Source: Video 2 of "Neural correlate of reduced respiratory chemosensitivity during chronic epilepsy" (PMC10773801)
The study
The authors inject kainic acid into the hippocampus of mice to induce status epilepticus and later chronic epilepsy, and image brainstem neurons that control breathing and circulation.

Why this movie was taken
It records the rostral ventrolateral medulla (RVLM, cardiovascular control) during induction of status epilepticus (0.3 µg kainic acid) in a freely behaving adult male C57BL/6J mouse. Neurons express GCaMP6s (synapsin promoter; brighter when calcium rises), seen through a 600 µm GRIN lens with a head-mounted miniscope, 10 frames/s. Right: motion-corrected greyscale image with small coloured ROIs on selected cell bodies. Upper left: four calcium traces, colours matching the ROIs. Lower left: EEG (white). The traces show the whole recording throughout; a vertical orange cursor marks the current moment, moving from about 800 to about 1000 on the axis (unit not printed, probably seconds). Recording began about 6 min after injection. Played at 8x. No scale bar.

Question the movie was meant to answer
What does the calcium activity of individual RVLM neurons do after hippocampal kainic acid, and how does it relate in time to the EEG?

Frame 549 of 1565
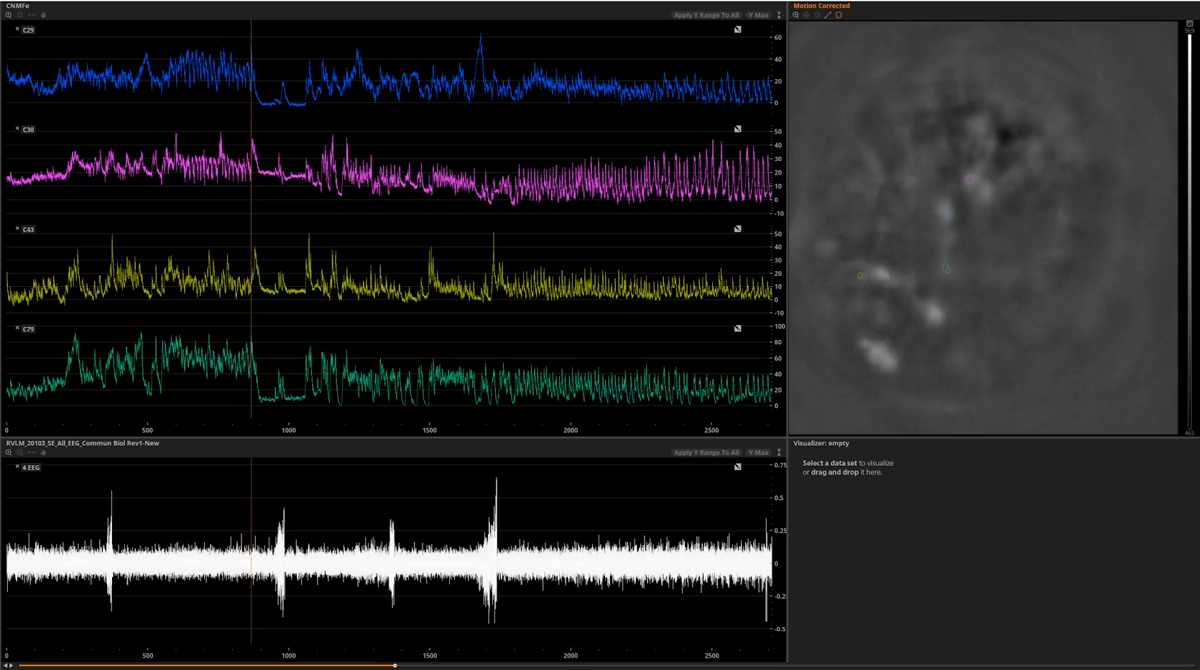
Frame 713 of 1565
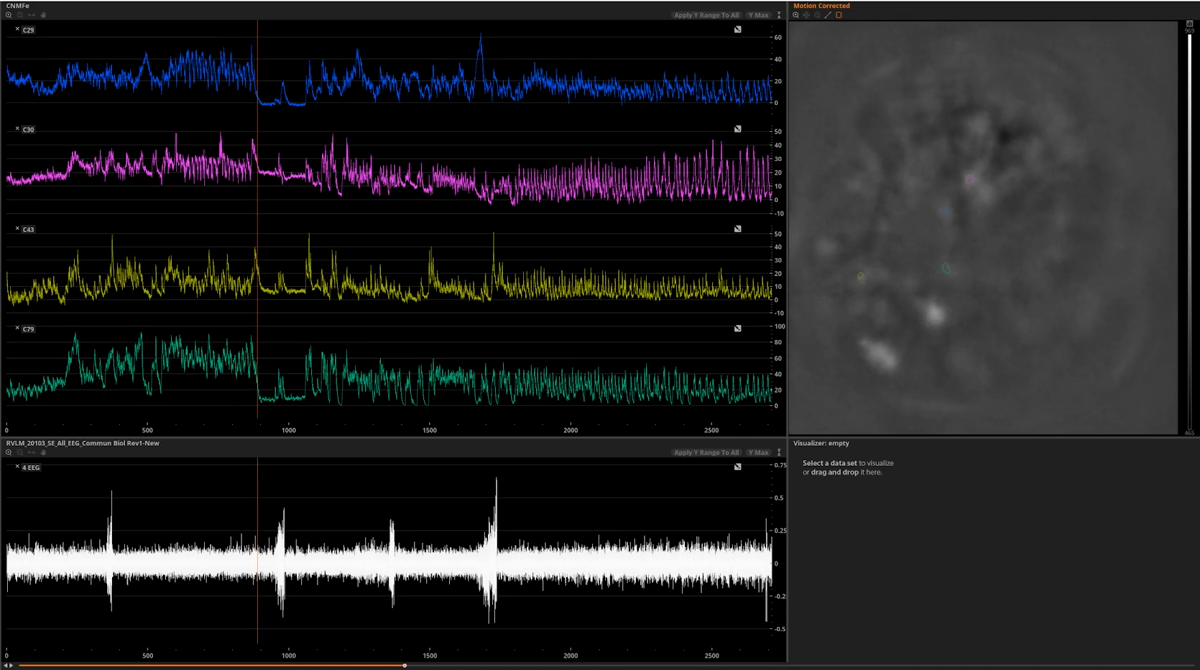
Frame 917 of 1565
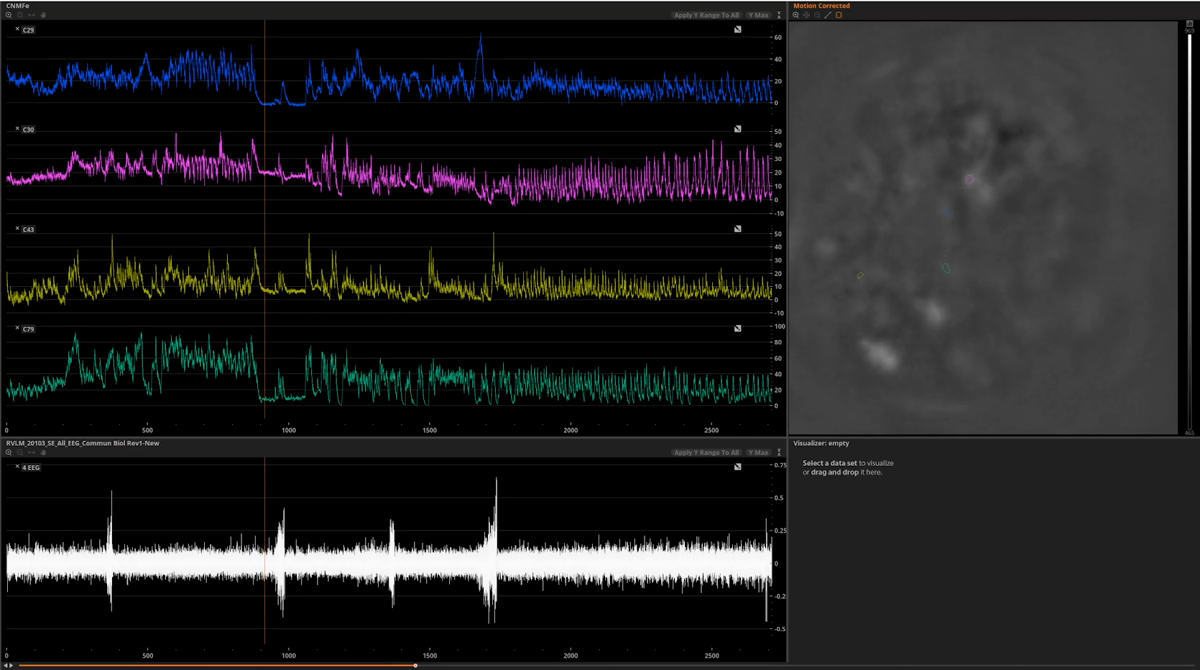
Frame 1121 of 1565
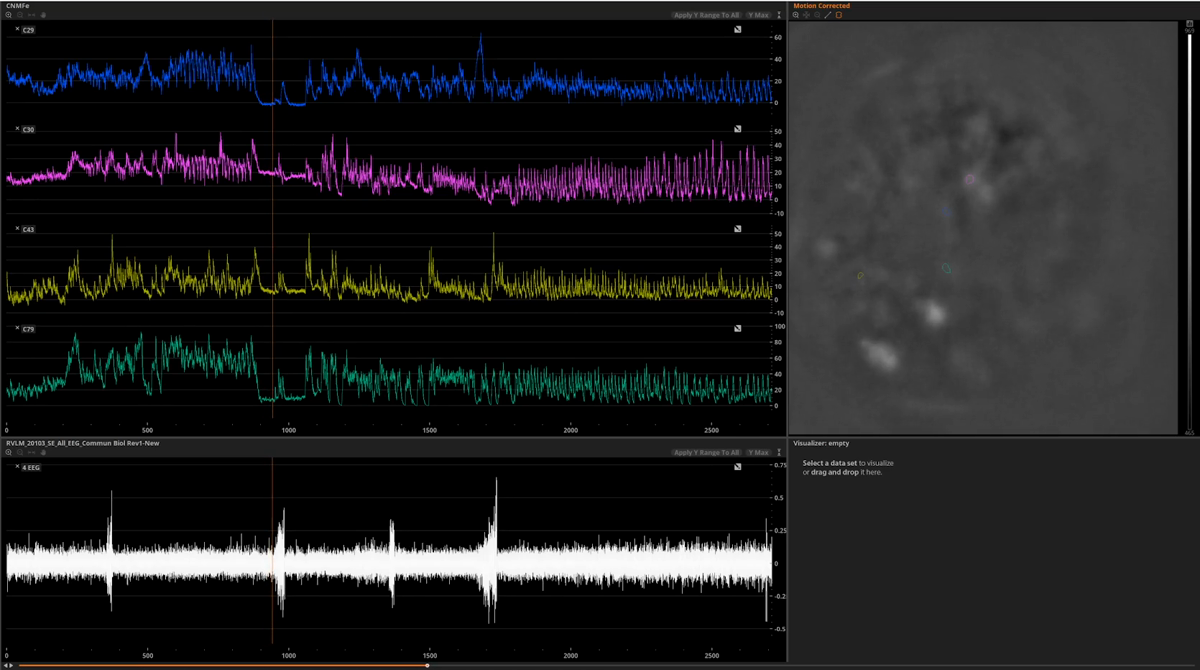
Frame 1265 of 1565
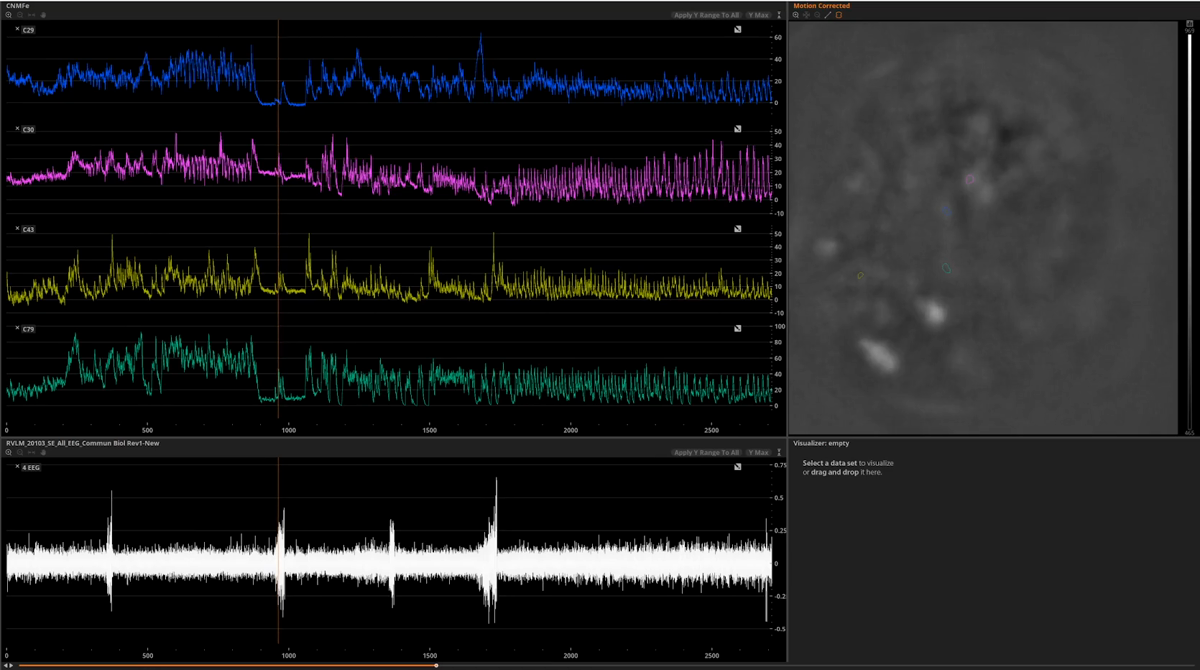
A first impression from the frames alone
A sharply bounded, field-wide quiet state begins long before the EEG discharge and resumes after it. Seen: after a last shared surge near 866, all four traces fall to nearly flat levels by about 900, and contrast in the surrounding tissue drops. The next EEG discharge only builds from about 951. It breaks the quiet briefly, and the traces then return to the same floor through the end of the movie. The full traces place recovery near 1060, with no large EEG burst. C29 and C79 show almost square entry and exit. Inference: the field may switch between active and silent states, through lost excitation, strong inhibition or depolarization block, partly independently of the cortical discharge. Because the full traces show no comparable silence before the other discharges, it is not a reliable precursor here.

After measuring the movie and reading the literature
Most traced brainstem cells go quiet together
In one mouse given a seizure-inducing drug, all four displayed brainstem cells went nearly flat for about two and a half minutes with one interruption, but two other spots began to brighten before it ended, and the published figure shows a different EEG from the movie, so the link to the brain's seizures cannot yet be told.

What could not be tested comes first. There is no behaviour video, breathing, blood pressure, unfiltered fluorescence or vehicle control, and the paper gives two different EEGs for this recording. The cause of the quiet is therefore inference.

The quiet itself is seen. In 4 of 4 displayed RVLM traces activity falls to low plateaus by about 900 s, is interrupted at about 953-986 s and recovers near 1060 s; variability drops 9- to 15-fold. In displayed pixels, 3 of 4 traced cells fall below their earlier minimum; C30 does not. Structures stay recognisable at about 24% lower contrast.

'Field-wide' holds only early. At 900-925 s all 9 bright regions measured are low or falling. Then 2 of 9, both untraced, brighten at about 937 and 945 s, before the movie's EEG discharge builds at 951-954 s, while 7 of 9 stay flat. This is one epoch in one mouse.

Apparent tissue motion also falls and returns in bouts during the interruption. Gradient registration gives 1.80 to 0.12 px, but phase correlation gives much smaller movement (dx SD 0.23 to 0.09 px), and calcium changes can leak into both. A small bout is flagged at 1000-1004 s although the traces remain quiet. Motion accounts for over half of the earlier variance in C30 and C79 but almost none in C29 and C43, so motion artefact cannot explain all traces.

Figure 2B shows this recording with all 5 plotted traces going low, and with an EEG that stops near 894 s, has isolated spikes near 956-981 s, and resumes near 1062 s. The movie EEG keeps its amplitude and shows a discharge. Against simple lockstep, calcium oscillates late in Fig. 2B while that EEG is low. Precedence and independence from cortical discharge cannot be judged until this is resolved.

A similar epoch appears in 1 of 3 other movies: RTN, another mouse, strong in 2 of 4 traces and weak in 2, traces only. Only 1 of 4 clear discharges before 1800 s in Movie 2 lies in such an epoch.

The likeliest reading is a quiescent or motionless state. RVLM C1 activity is already known to be low in quiescence. Seizure-linked suppression remains a serious rival, helped by the EEG drop in Movie 1's second block. Depolarization block is unlikely because calcium is low. Supplementary Figs 3-4 could not be opened.

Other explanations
1) Seizure-linked suppression of medullary cells (descending inhibition or lost excitation), about 30%. For: one similar epoch in each of the two SE recordings, each containing one EEG discharge; 2 of 9 regions rise as the others stay low; in Movie 1 EEG height falls to 15.5 px in the second block against 24-26 earlier, like post-discharge suppression. Against: Movie 2 EEG height does not fall; only 1 of 4 clear discharges before 1800 s in Movie 2 and 1 of about 7 in Movie 1 lies in such an epoch. Inhibition untested. Overlaps with the best explanation.
2) Mainly optical (focus/posture shift, less motion artefact), about 15%. For: dark structures also lose contrast, and there is a sustained apparent offset between epochs. Against: r 0.95 between images, gradual decay, two regions brighten.
3) Depolarization block or spreading depolarization, about 3%. Traces fall to low levels; no wave seen. Not tested with DC potential.
4) Clipping, about 2%. Three of four traces later go lower.
Independence from the cortical discharge: cannot tell. The movie EEG suggests it; the Fig. 2B EEG for the same recording argues against it.

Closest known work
Nearest: PMC13736338 (opened, passages; review): RVLM C1 activity by fibre photometry is relatively low in NREM sleep or quiescence and rises with arousal and rearing. Same: RVLM activity follows behavioural state. Left as new: a joint low epoch in single RVLM cells during KA-induced SE, with 2 of 9 measured regions rising within it; one recording.
PMC10773801 (opened; source): plots the epoch, does not discuss it.
PMC11817788 (opened, passages): focal limbic seizures in awake mice reduce cholinergic arousal; not medulla.
PMC9807672 (opened, passages; review): descending inhibition or spreading depolarization proposed for seizure-related brainstem dysfunction; no such recording.
PMC9643001 (opened, passages): same group; GFP controls argue that movement does not mimic large calcium signals, which counts against a purely optical reading.
PMC4770289 (opened, passages): CA1 flashes and waves after KA; hippocampus.
PMC9035526 (search listing only, not opened): fatal brainstem spreading depolarization.

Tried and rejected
Clipping: rejected for 3 of 4 traces. Frozen video: image updates continue in the quiet. Wholesale loss of focus: not supported (r 0.95), but a partial shift is not excluded. Other strict silences in Movies 1 and 2: none beyond one epoch each. Image motion in Movies 3 and 4 computed; no comparable block found, though Movie 4 is also still at 360-450 s (SD 0.06-0.10 px) and I did not quantify its cells then. Fig. 2B could not be digitised. Earlier wording withdrawn: a '15-fold' motion drop (one method only) and motion returning 'exactly' with the traces (timing is too coarse).

